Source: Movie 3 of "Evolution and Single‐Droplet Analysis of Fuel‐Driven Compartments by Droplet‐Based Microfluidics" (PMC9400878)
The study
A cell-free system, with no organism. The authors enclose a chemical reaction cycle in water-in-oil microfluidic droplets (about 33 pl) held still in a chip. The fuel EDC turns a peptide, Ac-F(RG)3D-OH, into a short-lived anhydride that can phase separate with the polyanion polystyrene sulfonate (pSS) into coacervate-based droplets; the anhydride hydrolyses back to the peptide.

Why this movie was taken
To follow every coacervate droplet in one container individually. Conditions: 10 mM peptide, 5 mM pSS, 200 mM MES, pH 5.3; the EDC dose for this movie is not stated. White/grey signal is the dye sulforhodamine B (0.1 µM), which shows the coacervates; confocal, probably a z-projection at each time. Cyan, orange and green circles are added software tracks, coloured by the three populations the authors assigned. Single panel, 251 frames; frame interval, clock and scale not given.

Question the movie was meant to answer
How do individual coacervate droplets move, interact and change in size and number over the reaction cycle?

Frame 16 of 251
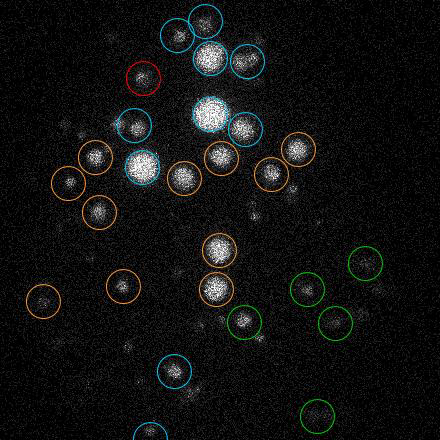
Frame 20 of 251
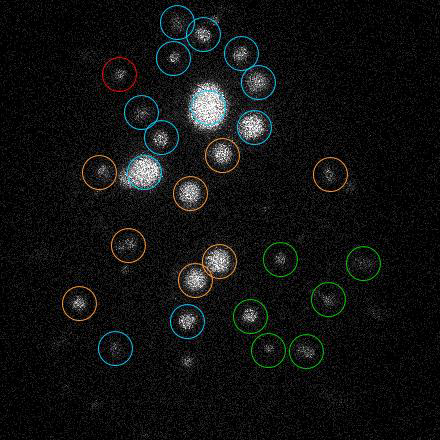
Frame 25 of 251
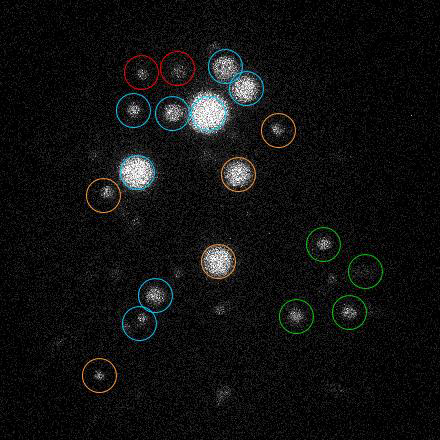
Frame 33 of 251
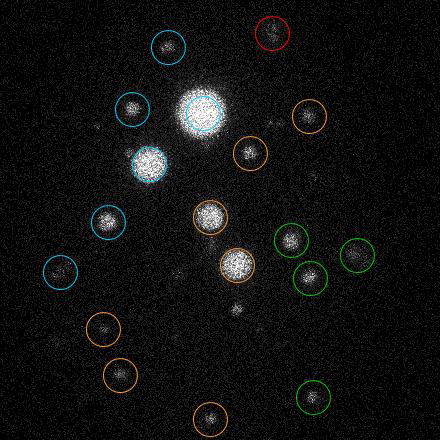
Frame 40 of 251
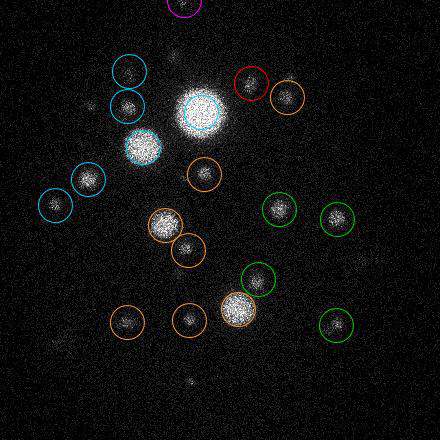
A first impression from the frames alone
Coacervates seem to ride a two-sided circulation, up the flanks and down the midline. Seen: between about frames 20 and 51, small bodies low in the container move out to the left flank and then up it toward the large left-hand coacervate. Over about 15-58, members of the right-hand population climb the right flank. Meanwhile the two bright central coacervates move downward overall (about 25-86). The right mid-sized body rises until about 58 and then descends closer to the midline until about 101. A small right-hand body moves inward before its track ends. This is more structured than the 'local circulation' suggested in the notes. Known: oil moving past a held droplet can drive paired internal vortices with return flow along the axis; Marangoni or thermal flow can do the same. Inference: flow, not only diffusion, may deliver partners, produce the 'populations' and gather the dominant body where the streams converge near the top. If so, container hydrodynamics partly sets coarsening and final size.

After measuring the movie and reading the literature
Droplets wander at random; no circulation shown
Some droplets climb the sides and two large ones sink along the middle of the container, but counted over all tracked droplets the motion looks like random jostling and does not add up to a circulating current, as the authors already stated.

The first reader saw small coacervates climb both flanks while two bright ones descended the midline, and proposed paired vortices in the container. I rebuilt the trajectories from the authors' circles. The named paths exist. They do not represent the population: in frames 15-58 only 6 of 13 left-flank and 7 of 11 right-flank tracks move up, and 10 of 20 midline tracks move down.

What cannot be tested comes first. There are no free inert tracers, no depth data and no slow-flow comparison, and this is one container. The cause of any drift is therefore untested.

What can be tested is whether bodies keep direction. Net displacement scaled by each track's own steps has spread 0.99 over 98 components, where a random walk gives about 1; 6 exceed 1.96, about chance, although 5 of these are vertical. The strongest outlier rises along the midline, opposite to the claim. Displacement grows nearly linearly with time, and small bodies diffuse about four times faster than large ones. Successive steps are uncorrelated, but that test would detect a 2 px/frame circulation only 14% of the time, so I do not lean on it.

The averages do favour the claim. Flanks move up relative to the midline with p=0.03 in frames 15-58 (0.01-0.10 over linking choices). But the midline descent rests on two large orange bodies: without them p=0.175 and flanks and midline both move up. Small midline bodies do not return downward. Circulation around two lobes is not significant (p=0.34), while injected vortices of 2 px/frame, about 0.035 um/s, are detected 99% of the time. Flow of about half that speed is not excluded. Frames 1-14 show a larger contrast (p=0.004) from seven tracks per flank when linking is hardest; it is absent in frames 59-108. Simulated merging random walkers did not reach the 15-58 contrast in 400 runs, but their spread was too narrow to be a fair null. Neither of two other movies shows the contrast, both being weak tests.

The best account is Brownian motion of settled coacervates interrupted by fusion. Large bodies do lie nearer the midline here; that gravity gathers them on a concave floor is inference, and the second movie gave no clean trend.

The source paper settles novelty. It plots these paths in Fig. 5b, states there is no convective flow and that motion is exclusively Brownian, and stopped the oil flow before imaging. What I add is an upper bound. A brief early drift remains possible but unlikely.

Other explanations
1. Weak steady two-lobe flow (oil, Marangoni, thermal), ~6%. For: contrast p~0.03. Against: circulation p=0.34; 13 of 24 flank tracks up; small midline bodies do not return down; oil flow stopped. Not excluded at or below ~1 px/frame.
2. Brief early drift (first ~75 s) from loading or settling, ~7%. For: p=0.004 in 1-14, gone by 59-108. Against: 7 tracks per flank, linking-sensitive (gate 30 without size penalty p=0.055), circulation p=0.22. The test there has 66% power at 2 px/frame, so it is a weak negative. A link-free image correlation disagreed but looked biased.
3. Small bodies drawn on average toward the large cyan body because fusion removes those that arrive there. Inferred; would be part of the best explanation. The simulation did not support it: mean bias 0.40+/-1.28 early and 0.01+/-0.78 in 15-58.
4. Linking swaps and author-selected, manually corrected tracks. Contributes: the contrast changes about twofold with linking.
5. Stage drift or rotation, ~4%. Container x-edges were estimated at 26-60 and 342-368 px, but the early outline is too faint to be reliable, and vertical drift could not be measured because the container fills the frame height. Beyond 80 px neighbours show almost no common motion.

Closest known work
PMC9400878 (source; opened) is the nearest: same container, concludes no convection and Brownian motion only. My result agrees. All that is left as new is a step-level test with an upper bound on a two-lobe flow.
PMC10582082 (opened by keyword): same peptide/pSS chemistry in microfluidic droplets; coacervates fuse to one that sinks to the floor. Same settling; the passages returned do not mention convection.
PMC6125365 (opened by keyword): vortices in trapped globules with wetting fluid flowing past. The proposed mechanism exists, but needs outside flow, stopped here; their droplets had one vortex, not two.
PMC7560875 (opened by keyword): related fuel-driven coacervates, fragments drift by Brownian motion; no container flow.
PMC6189759 (not opened; abstract): review of thermocapillary flow.

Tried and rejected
Raw-image tracking fragmented into 1,535 tracks; first circle detector missed dim colours, fixed in a check. Link-free ensemble correlation gave implausible values (midline -9.7 px/frame in 59-108) and is not used. Merging-Brownian simulation: mean near zero, spread too narrow for a fair null. Velocity autocorrelation as a flow test: too weak, 14% power at 2 px/frame. Container-edge drift: early outline too faint. Size-versus-midline relation in s003 not monotonic. Vacuoles and shells in s003 frames 38-43 are outside this finding; the paper describes vacuoles in its pU coacervates.

